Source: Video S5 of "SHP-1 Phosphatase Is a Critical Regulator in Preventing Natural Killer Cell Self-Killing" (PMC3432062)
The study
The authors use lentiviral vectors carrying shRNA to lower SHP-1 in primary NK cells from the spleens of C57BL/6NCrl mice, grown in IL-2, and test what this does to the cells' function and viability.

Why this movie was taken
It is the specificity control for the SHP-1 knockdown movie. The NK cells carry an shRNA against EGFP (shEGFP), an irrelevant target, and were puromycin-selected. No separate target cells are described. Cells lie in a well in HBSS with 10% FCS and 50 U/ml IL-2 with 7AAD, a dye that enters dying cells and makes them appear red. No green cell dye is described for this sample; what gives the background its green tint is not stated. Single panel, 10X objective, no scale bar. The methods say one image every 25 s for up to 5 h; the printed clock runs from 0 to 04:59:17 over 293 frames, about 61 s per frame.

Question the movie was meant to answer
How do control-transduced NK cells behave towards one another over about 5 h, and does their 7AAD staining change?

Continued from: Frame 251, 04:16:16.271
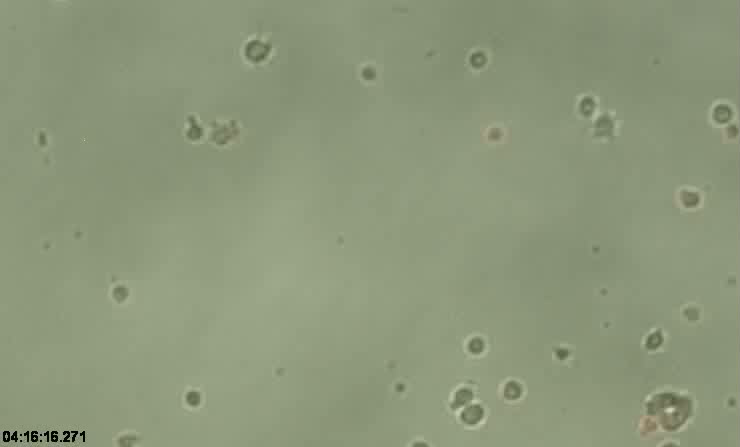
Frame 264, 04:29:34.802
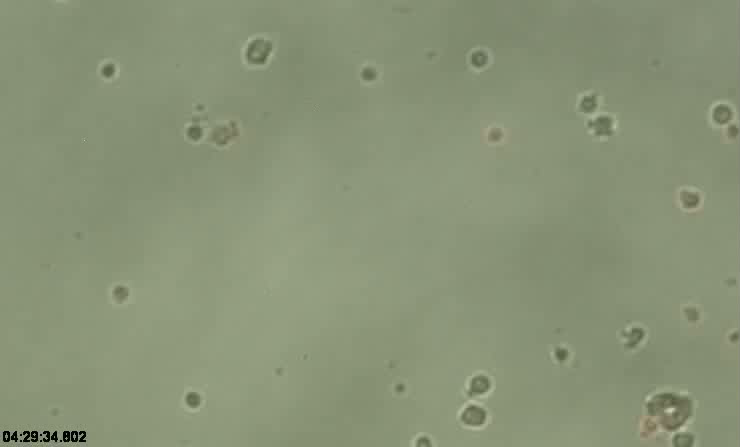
More membrane failure is becoming visible in settled control NK cells, while the active ones remain unstained. The upper-left giant stays lobed and pale and its 7AAD deepens slowly, so death is now the best reading. The pale cell below the right edge also becomes faintly positive from about 4:20, some 20 min after it lost contrast, with no cell against it. The compact right-hand cell stains a little more. The giant's partner rounds up unstained as its projection gives way to small separate bodies, fitting shed fragments or departing debris.

The crawler on the large lower-edge cell shifts directly above it by about 4:20, then lifts slightly away to the upper right by 4:29, perhaps still linked by a narrow tail (uropod). Neither shows convincing stain, which supports weak, renewable adhesion over a stable killing synapse. The round cell above them disappears between 4:22 and 4:25, unstained when last seen, so its fate is unknown; the nearby third cell had gone by 4:18.

The right-hand crawler creeps left, changing shape repeatedly, and ends curved and lobed, probably from renewed cortical remodelling. Elongated 7AAD-positive bodies at 4:22 and 4:25 are transient, probably drifting debris.

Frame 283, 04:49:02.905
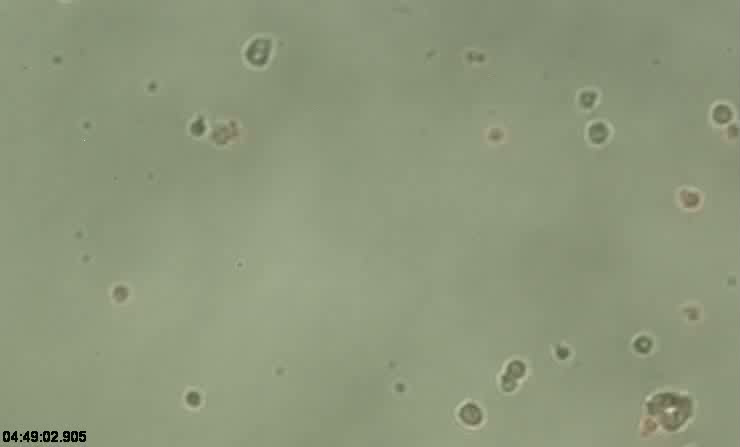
Several settled control NK cells are dying or being lost, while motile ones still part intact. The solitary round cell in the upper middle turns pale at about 4:36-4:37 and is two small dark bodies from 4:38 onward; these gain a faint 7AAD tint from about 4:45. Such rapid loss of contrast fits collapse after membrane rupture, with no attacker evident.

The upper-left giant stays lobed, now for about 40 min, and keeps gaining 7AAD, as do the compact right-hand cell and the pale cell below it. The lone round cell on the left, pale for over an hour, also becomes faintly tinted from about 4:42. Active crawlers, the upper-row giant and the upper-left giant's partner stay unstained, so the rise is specific to certain cells. Most of these cells have nothing touching them.

At the lower edge, a small cell joins the large cell's lower-left side by 4:39. By 4:47 it has gone from there and the crawler is moving away with a second body attached, perhaps that cell or a tail. The large cell remains round with full contrast but gains a faint tint from about 4:38, so slow damage cannot be excluded. The right-hand crawler rounds up and stops, and the irregular upper-right cell becomes smooth.

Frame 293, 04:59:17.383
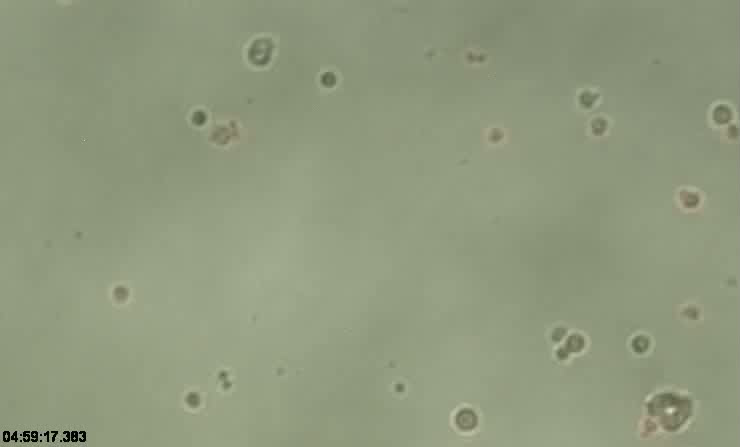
The control NK cells end the film still joining one another. The crawler carries its attached body to a small cell, touching it by about 4:52. They stay in a row until 4:57, then regroup as a compact trio by 4:59. The attached body keeps its own rounded outline and shifts around the crawler, so a partner cell fits better than a tail. It has turned paler without convincing 7AAD, so early damage or a focus shift is possible.

The lower cell of the upper-right pair shrinks and pales between about 4:57 and 4:58 and looks faintly stained in the last frame, probably membrane failure, with its neighbour close but not touching. The upper-left giant has stayed lobed for over 50 min and is clearly, if weakly, 7AAD-positive, so it has probably died, while its partner is round and unstained. The two bodies left by the upper-middle cell keep their faint tint. The stained body at 4:54 drifts through.

Over five hours, most contacts were harmless. At least six or seven settled cells nevertheless ended faintly 7AAD-positive, most without a visible attacker. That suggests slow background death more than widespread fratricide, though SHP-1's role cannot be judged from this control alone.

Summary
Primary NK cells crawl by reshaping their actin cortex and sample one another through brief adhesions. In NK cells generally, inhibitory receptors recruit phosphatases such as SHP-1, which help stop such contacts from becoming lethal (PMC8903836). Here the cells began mostly single, many elongated and 7AAD-negative. From about 0:20 they met, chained and parted, and partners usually left intact. At the upper-left giant, one small cell stayed for most of about 1:40–2:38 without visible membrane failure; a later partner stayed against or beside it from about 3:09 to the end.

A few cells fragmented without an evident attacker (from about 1:05). Both giants became lobed between 3:09 and 3:34 and then recovered, so lobing alone was not death. At 4:05–4:06 the upper-left giant paled and collapsed within a minute, then took up 7AAD from about 4:10, so it probably died. A small round cell in the upper right half faded at 2:08–2:14 and stained from about 2:25; a small cell near the right edge paled at about 4:00–4:03 and stained from about 4:20; the upper-middle cell collapsed at 4:36–4:38. By the end about half as many outlines remained, mostly round, and some crawlers were still forming groups.

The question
The movie answers this partly. Control NK cells met repeatedly and mostly parted unharmed; contacts around 0:43–0:58 and 1:40–2:38 show this best. I saw no unambiguous killing of one NK cell by another. The best candidate is the upper-left giant, which had a small cell beside it for most of an hour before it collapsed. The small upper-right cell faded 10–20 min after a crawler passed closely, which is weaker evidence. Most other dying cells had nothing touching them.

7AAD staining did change, slowly and weakly. Strong positives were present at the start or drifted through, but at least six or seven settled cells gained a lasting faint stain, mostly after 3:55. In several, loss of contrast came first and stain followed 5–20 min later, as expected when a membrane fails. Active crawlers and the upper-row giant stayed at background, so the change in background tint does not explain it. The large lower-edge cell's late tint, with normal contrast, is the least certain. The stained spot on the flat object dims by about 85%, so brightness cannot be compared across the film. Lost cells could hide more deaths.

In the companion SHP-1-knockdown movie, some bodies stain more strongly by about 3:04 than any settled cell here, but a comparable share carries at least a faint tint at the end. With one field each and different display settings, SHP-1's effect cannot be judged from this.

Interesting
1. Large cells bleb and recover. The upper-row giant was lobed at 3:23–3:34 and round by 3:39, at about its former size. This may be reversible myosin-driven blebbing or small cells lying on top; I am confident the outline recovered, less so why. Annexin V and caspase reporters, a membrane dye and a ROCK inhibitor would separate these from apoptosis.

2. A cell may visit dead material. An unstained round cell lies against the stained flat object by 2:59, moves along its lower side at about 3:23–4:00, slips away, and a cell is close again at about 4:22–4:31. The object shifts while the cell is on it. NK cells may adhere to or probe debris. Confidence is moderate for the contact, low for a purpose. Labelled cells offered dead versus inert particles would test it.

3. The population thins and rounds. About 37 outlines, including debris, are counted at the start and 19 at 4:59, with few elongated cells late. Detachment, emigration, death or declining motility could contribute. I am fairly sure of the trend, not its cause. Wider-field nuclear tracking, with fresh medium and reduced-light controls, would help.

